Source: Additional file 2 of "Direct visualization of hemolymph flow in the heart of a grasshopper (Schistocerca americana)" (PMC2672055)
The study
The authors inject microbubbles as high-contrast tracers into living adult-sized (1.3–1.7 g) male grasshoppers and film the dorsal abdomen with synchrotron x-ray phase-contrast imaging.

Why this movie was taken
It is a typical view of the heart region with tracer bubbles present. It is one greyscale panel, a lateral view of the 3rd abdominal segment, dorsal up and anterior right; no fluorescent marker is used. The image is a 2D transmission projection, so structures at different depths overlap. Round outlines are injected bubbles (10–150 µm), which are buoyant; a mass of bubbles in the lower third lies in the perivisceral sinus against the dorsal diaphragm. Other bubbles lie in the heart and the surrounding pericardial sinus. A main tracheal trunk runs antero-posteriorly. The dorsal edge of the abdomen is at the top; the diagonal line at lower left is the margin of the Kapton holding tube. Field of view 1.3 × 0.9 mm; recorded at 30 Hz. The printed clock appears to run from 17:39:12 to 17:39:20, but the file contains many duplicate frames.

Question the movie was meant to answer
How, if at all, do the bubbles and the surrounding structures move over time, and does this differ by location?

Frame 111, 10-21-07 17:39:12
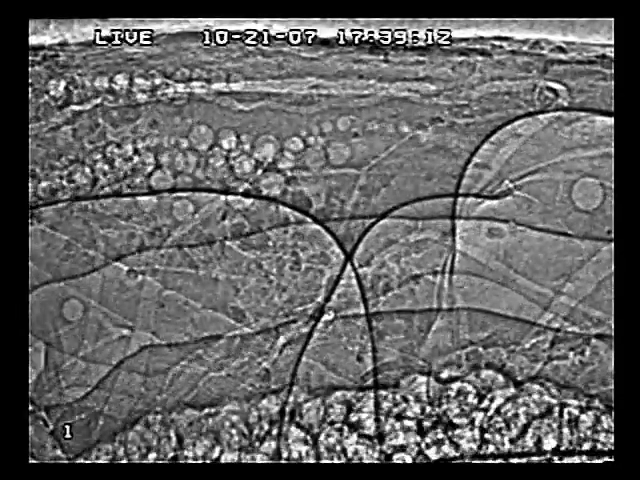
The grasshopper's dorsal circulation is in view: a tubular heart lies beneath the back of the abdomen inside a pericardial sinus, and the dorsal diaphragm separates that sinus from the perivisceral sinus around the gut. In insects generally, hemolymph enters the heart through valved ostia, and waves of muscle contraction drive it along the tube, most often toward the head. It then returns through the open body cavity, helped by abdominal pumping and by movements of the diaphragm and viscera. Hemolymph itself gives almost no x-ray contrast, so the injected bubbles act as tracers. They test whether flow is pulsed, steady or reversing, and whether each compartment moves independently; buoyancy means they can lag behind the fluid or lodge dorsally.

At this moment bubbles have reached several compartments. A dense mass is packed beneath the dorsal diaphragm, which probably holds it back as it floats upward. Looser clusters collect dorsally in the posterior half of the field, in the heart and pericardial region, and a few larger bubbles sit alone. Fine tracheae cross the tissue, and the broad, sharp arcs are probably walls of air-filled tracheae or air sacs. Overlapping depths leave individual bubbles' compartments uncertain, and one frame cannot reveal heartbeat phase or flow.

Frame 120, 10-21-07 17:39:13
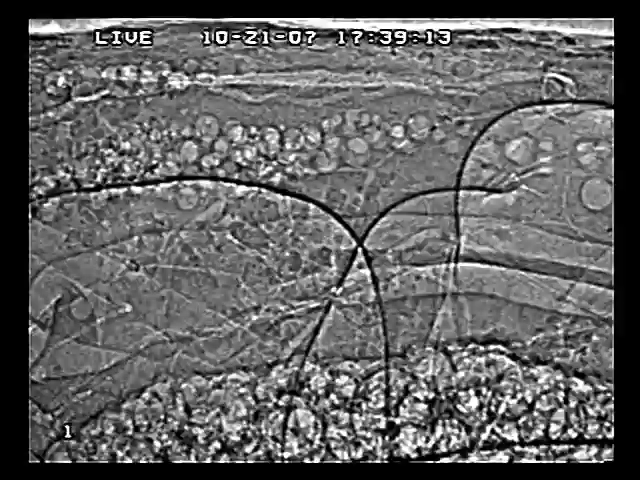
The heart is probably in late systole: the bubble-filled band stays narrow throughout while the deeper tissues are carried up and forward. The bubble that led the dorsal cluster advances only about 10–15 µm, no more than the tracheal crossing and the two isolated bubbles (about 20–25 µm), so the cluster is not pushed headward as a body. Instead, about halfway through this third of a second, fast tracers appear ahead of it as blurred smears and then settle as sharp bubbles, filling well over 100 µm in front of the old leader. A second group arrives beneath the largest tracheal arc, where none stood before. The smears do not show direction: these tracers may be slipping past the cluster toward the head or returning from farther forward.

The tracheal arcs also rise about 20–30 µm, and the perivisceral bubble mass bulges dorsally, most obviously in its posterior part, while the uppermost row of bubbles, near the back, barely moves. This pattern suggests visceral or ventilatory pumping, perhaps with the dorsal diaphragm being pushed or pulled upward, beneath a steadier body wall.

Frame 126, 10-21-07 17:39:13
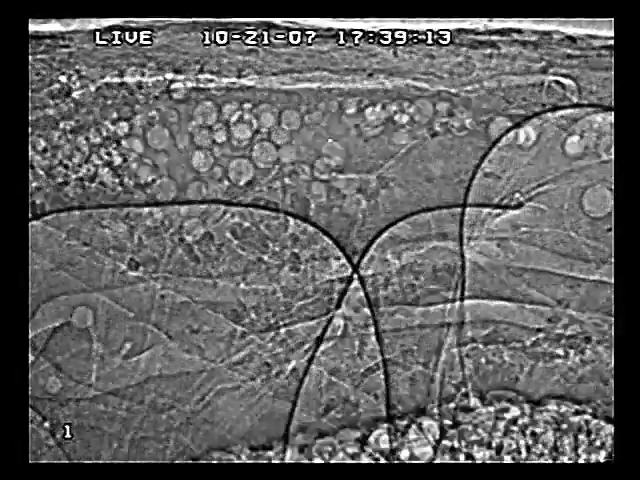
The dorsal circulation is entering the opposite phase. The perivisceral bubble mass recoils ventrally by well over 100 µm, and its posterior part nearly leaves the field. The posterior tracheal arcs sink about 45–55 µm, but the top of the anterior arch and the isolated bubbles move only about 10–20 µm, so the tissues deform rather than shift together. This reversal supports a pumping cycle, with the dorsal diaphragm probably moving down with the viscera. As the mass starts to fall, three free tracers beneath the anterior arch slip about 45 µm toward the tail while the tissue beside them holds still or moves forward, so flow there is briefly retrograde.

The heart-region space then opens, a few hundredths of a second after the mass begins to drop: the bubble-filled band deepens both dorsally and ventrally, mainly late in the interval, and its crowded bubbles separate in clear fluid. Some bubbles rise as the deeper tissue falls, so they are not simply carried with it. Heart relaxation and refilling (diastole) would explain this, as would pericardial expansion; no ostium or complete heart wall is traceable. The row near the back, steady before, is now disrupted, so that layer is not fixed.

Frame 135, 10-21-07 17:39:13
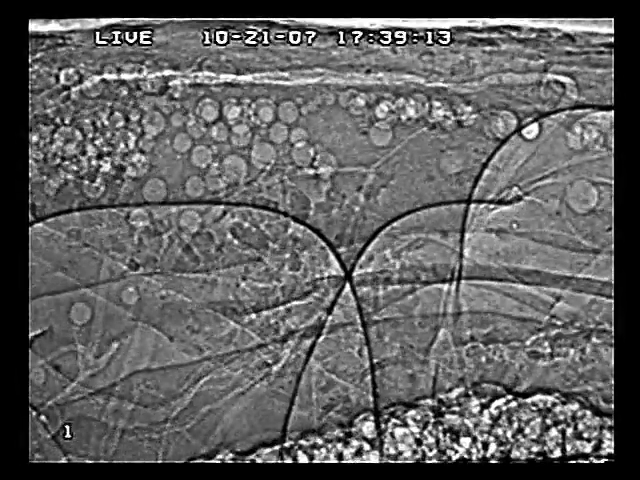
Hemolymph in the anterior heart region is carrying tracers toward the head and the back, while tissue beside it drifts the other way. Two free bubbles at the anterior edge of the cluster each advance about 70–100 µm and rise roughly 30–80 µm, and the more dorsal one slows as it goes; a third, deeper bubble travels the same way at about 0.5 mm/s. The tracheal crossing and the large anterior bubble shift backward some 15–30 µm, so tissue motion cannot carry these bubbles forward. The rest of the cluster hardly moves, so flow is local or many bubbles are lodged. The band stays wide open throughout, so this drift accompanies filling rather than ejection by a narrowing heart; inflow from behind or a pericardial current could drive it, with buoyancy adding to the rise.

The perivisceral mass begins returning dorsally, by about 15–30 µm, as a probable tracheal trunk's upper edge rises about 45–55 µm and its lower edge less than half that, suggesting widening or separating overlapping walls. Meanwhile the posterior arcs stay low, weakening my earlier idea that arcs and viscera share one pumping motion.

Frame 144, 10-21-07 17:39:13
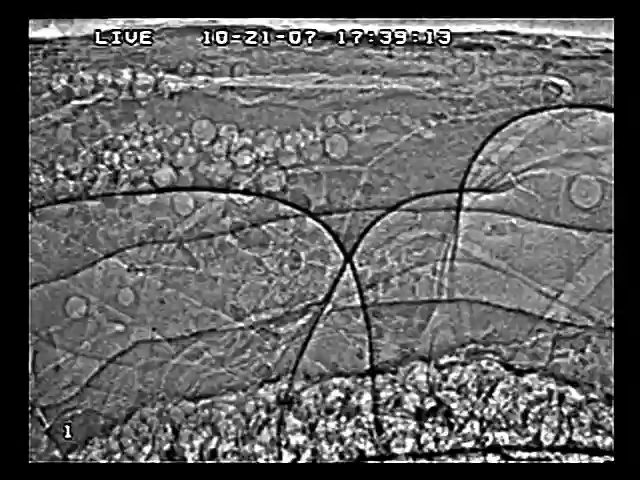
The heart is probably contracting (systole) after the filling seen earlier. The bubble-filled band shrinks from roughly 240 to 150 µm deep as its upper side sinks away from the back, and its tracers crowd together posteriorly. The narrowing is over within about 0.15 s, and the perivisceral mass climbs mostly after it, so squeezing from below cannot be what starts it. The most anterior bubbles leave toward the head: one beneath the arch moves about 30 µm forward, then smears and is gone within a tenth of a second. Meanwhile a row of bubbles re-forms just beneath the back, separated from the main cluster by clear fluid. It probably lies in pericardial space that widens as the heart narrows.

Below, the presumed tracheal trunk probably inflates: midway along it the walls separate from about 45 to over 80 µm. Anteriorly its flattened upper edge vanishes in one step, leaving a more dorsal wall that had been there all along and rises smoothly, as if a collapsed wall had snapped open. The perivisceral mass climbs about 60–85 µm anteriorly and over 100 µm posteriorly. The tracheal arcs rise about 20–30 µm, mostly late, so they may share the visceral pumping with a delay, contrary to my last doubt. Isolated bubbles shift only about 10–20 µm.

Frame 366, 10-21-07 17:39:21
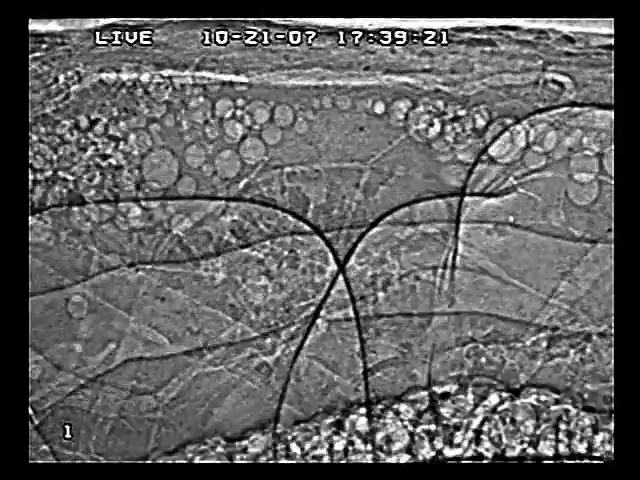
Over these eight seconds the circulation has carried many more tracers into the heart region, and larger ones. Bubbles that sat mainly posteriorly now reach the anterior end, some about 80–90 µm across against at most about 60 µm in the earlier cluster. Fresh delivery probably explains this, though some bubbles may have merged.

The pumping itself persists, with a cycle of about 1.1 seconds, and flow in the anterior heart region reverses within it. As the band narrows, anterior tracers accelerate toward the head, smear and clear out. Late in the narrow phase, while the perivisceral mass is high, tracers come back: at 17:39:15 a bubble about 150 µm across travels some 370 µm toward the tail in 0.13 s, nearly 3 mm/s on average. When the band reopens they creep headward again, about 200 µm over half a second in the clearest case. The stream is therefore partly a to-and-fro, and net transport is what remains of it. A pressure rebound ahead of this segment, or weak valves, could drive the return; the movie cannot say which. The band now reopens around clear fluid, probably refilling.

One posterior bubble remains almost where it was, so it is probably lodged outside this stream. The tracheal arcs also keep their layout: fast tracer transport coexists with tissue that only oscillates.

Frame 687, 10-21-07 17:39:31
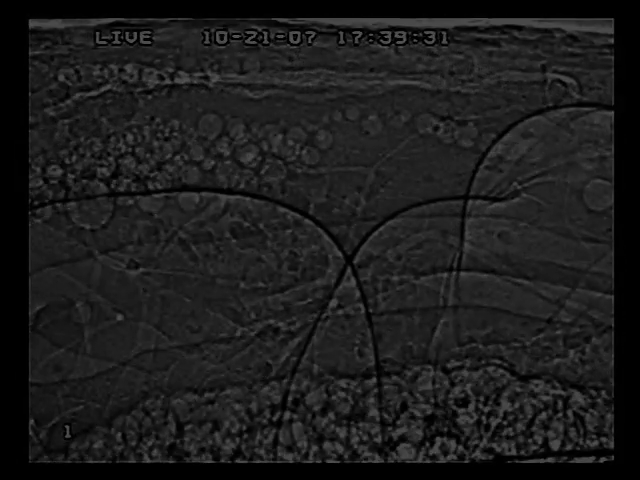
The pumping cycle is still running ten seconds later at roughly one per second, and the heart is probably entering systole again: the bubble-filled band narrows and its tracers crowd posteriorly as the perivisceral mass climbs. In the latest complete cycle the band shrinks before the mass rises, the anterior tracers thin out and nearly vanish at its peak, and bubbles reappear anteriorly as the mass falls, before the band has fully reopened. That timing fits the tailward return seen in earlier beats, although I cannot trace these particular bubbles.

Vertical excursions fade dorsally, from well over 100 µm at the perivisceral mass to about 80 µm at the presumed trunk's lower wall and 50–60 µm at the tracheal crossing, with little at the back. The crossing follows the mass by less than a tenth of a second, supporting one visceral or ventilatory pump with a delay.

The anterior heart region has not simply emptied. At comparable open phases it fills with large tracers, thins and fills again, with crowded moments near 17:39:23 and 17:39:27, so supply arrives in batches. It is thinner now than at its fullest. Isolated posterior and anterior bubbles only oscillate, suggesting they are lodged outside the stream.

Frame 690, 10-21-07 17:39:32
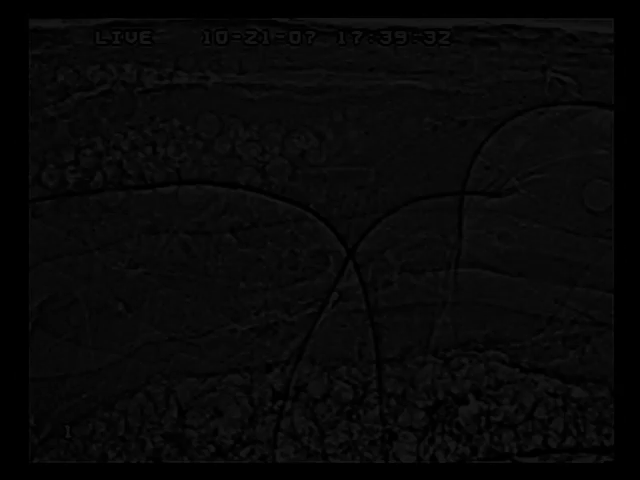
The heart is probably still in the early part of the systole that had begun in the previous view: only a tenth of a second has passed, and the narrow phase of these beats lasts about 0.6 s. The loose chain of bubbles that led the main cluster in the anterior heart region has largely vanished, leaving clear fluid and faint speckle, while posterior bubbles stay sharp, so the dimmer picture alone does not explain the loss. Sudden clearing soon after the band closes matches the headward ejection followed in earlier beats, though no bubble can be tracked out here. The thin lengthwise line just ahead of the cluster is a fine tracheal branch, present throughout, and carries no information about flow.

The perivisceral mass rises another 20–35 µm, most posteriorly, and the tracheal crossing climbs about 20 µm. The presumed trunk's walls and the anterior arch barely move, so the pump deforms these tissues unevenly. The main band narrows little more, so its contraction was already nearly complete while the viscera were still climbing. Several large bubbles in it, the row near the back and the isolated anterior bubble hold position. These are probably lodged or in slow fluid, so fast transport appears confined to part of the region.

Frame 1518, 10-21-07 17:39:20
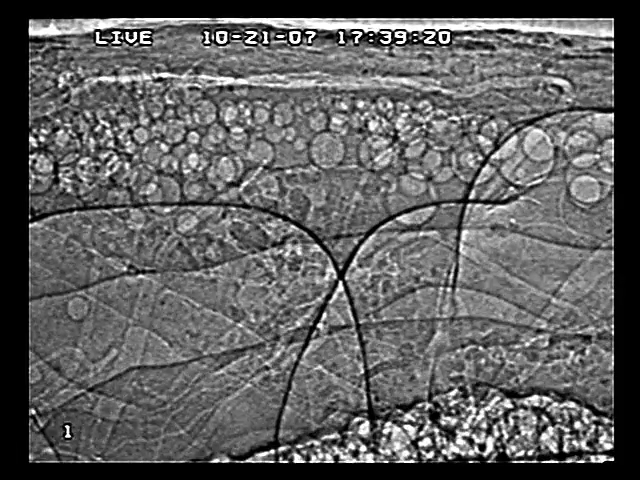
The same first eight seconds are shown again at about one-third speed, and this view from 17:39:20 belongs before the last one. The heart region is probably open in diastole: the perivisceral mass is low, its posterior part almost out of the field, and the band stands about 230 µm deep, with tracers spread along its whole length. The loading inferred from the 17:39:21 view was therefore already complete by 17:39:20. Some anterior outlines are about 120 µm across, although bubbles overlapping at different depths prevent telling single large bubbles from merged ones.

The slowed beats show the order of events. In all six complete closures the band narrows first and the perivisceral mass rises about 0.15 s later on average, so the heart is not being squeezed shut from below. The mass then falls abruptly, and the band reopens together with it or up to about 0.1 s later. Anterior tracers shoot headward as the band closes, several beats show them returning tailward late in the narrow phase, and they creep headward while it is open.

Compared with 17:39:32, the tracheal crossing lies about 55 µm lower and the anterior mass roughly 80 µm lower, while the anterior arch differs by under 20 µm, so pumping again fades dorsally. Anterior tracers are absent there at least partly because that view is in systole, so the difference cannot be read as net loss. An anterior bubble about 70 µm wide sits within some 20 µm of the same place in both, supporting lodging outside the stream.

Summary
The grasshopper's dorsal heart is probably filling and emptying beneath the back while a visceral or ventilatory pump works below it. Both are locked to one rhythm, with a cycle of about 1.1 s, throughout the first pass (17:39:12–17:39:32). The second pass repeats the first eight seconds at about one-third speed; it is not independent evidence, but it shows the order of events.

At 17:39:13 the perivisceral mass falls, the bubble-filled band deepens to about 240 µm and its tracers separate, which fits diastole. Later in that second the band narrows to about 150 µm and anterior tracers leave headward, which fits systole; the mass climbs mostly afterwards. Late in the narrow phase of several beats tracers come back toward the tail, and they creep headward again while the band is open. By 17:39:20 many tracers, some about 120 µm across, fill the region. The anterior end then thins and refills in batches. A few bubbles only oscillate throughout. The heart wall, its ostia and the bubbles' compartments were never resolved, so heartbeat phases remain inferences.

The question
The movie answers it largely. Bubbles and tissues move in pulses, and the motion differs by location. The perivisceral mass oscillates vertically by well over 100 µm, the tracheal crossing by about 50–60 µm, and the anterior arch and body wall much less. In the anterior heart region flow is fast and reverses within each of the clearest beats: headward ejection, then a return in which one bubble about 150 µm across travels some 370 µm tailward in 0.13 s (17:39:15), then slow headward drift of up to about 200 µm. Posterior tracers in the same band mostly rock in place, and isolated posterior and anterior bubbles only oscillate. Net flow is probably headward, but its amount and the division between heart and pericardial sinus are unresolved.

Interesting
First, the band closes about 0.15 s before the perivisceral mass rises, in all six closures measured, while the mass falls with or just before reopening. A contracting heart may therefore help draw the diaphragm and viscera up, and their fall may help the heart refill; alary muscles have been proposed to control diastolic inflow (PMC10822924). I am fairly sure of the timing, not of the cause. Recording heart and abdominal muscle activity during imaging, then silencing ventilation, would test it.

Second, the presumed tracheal trunk seems to share the rhythm. In the first beats its walls stand about 80 µm apart midway along when the mass is high and about 45 µm apart when it is low, and anteriorly an edge appears and vanishes abruptly, as if a wall collapsed and snapped open. Later beats show less change. Confidence is moderate because walls overlap; measuring trunk width every cycle alongside expired CO2 would help.

Third, tailward return late in systole means one heartbeat moves hemolymph both ways. Incomplete valves or pressure ahead of this segment could cause it. I am confident of the reversal in the clearest beats, less so of the driver; imaging neighbouring segments together would separate these.

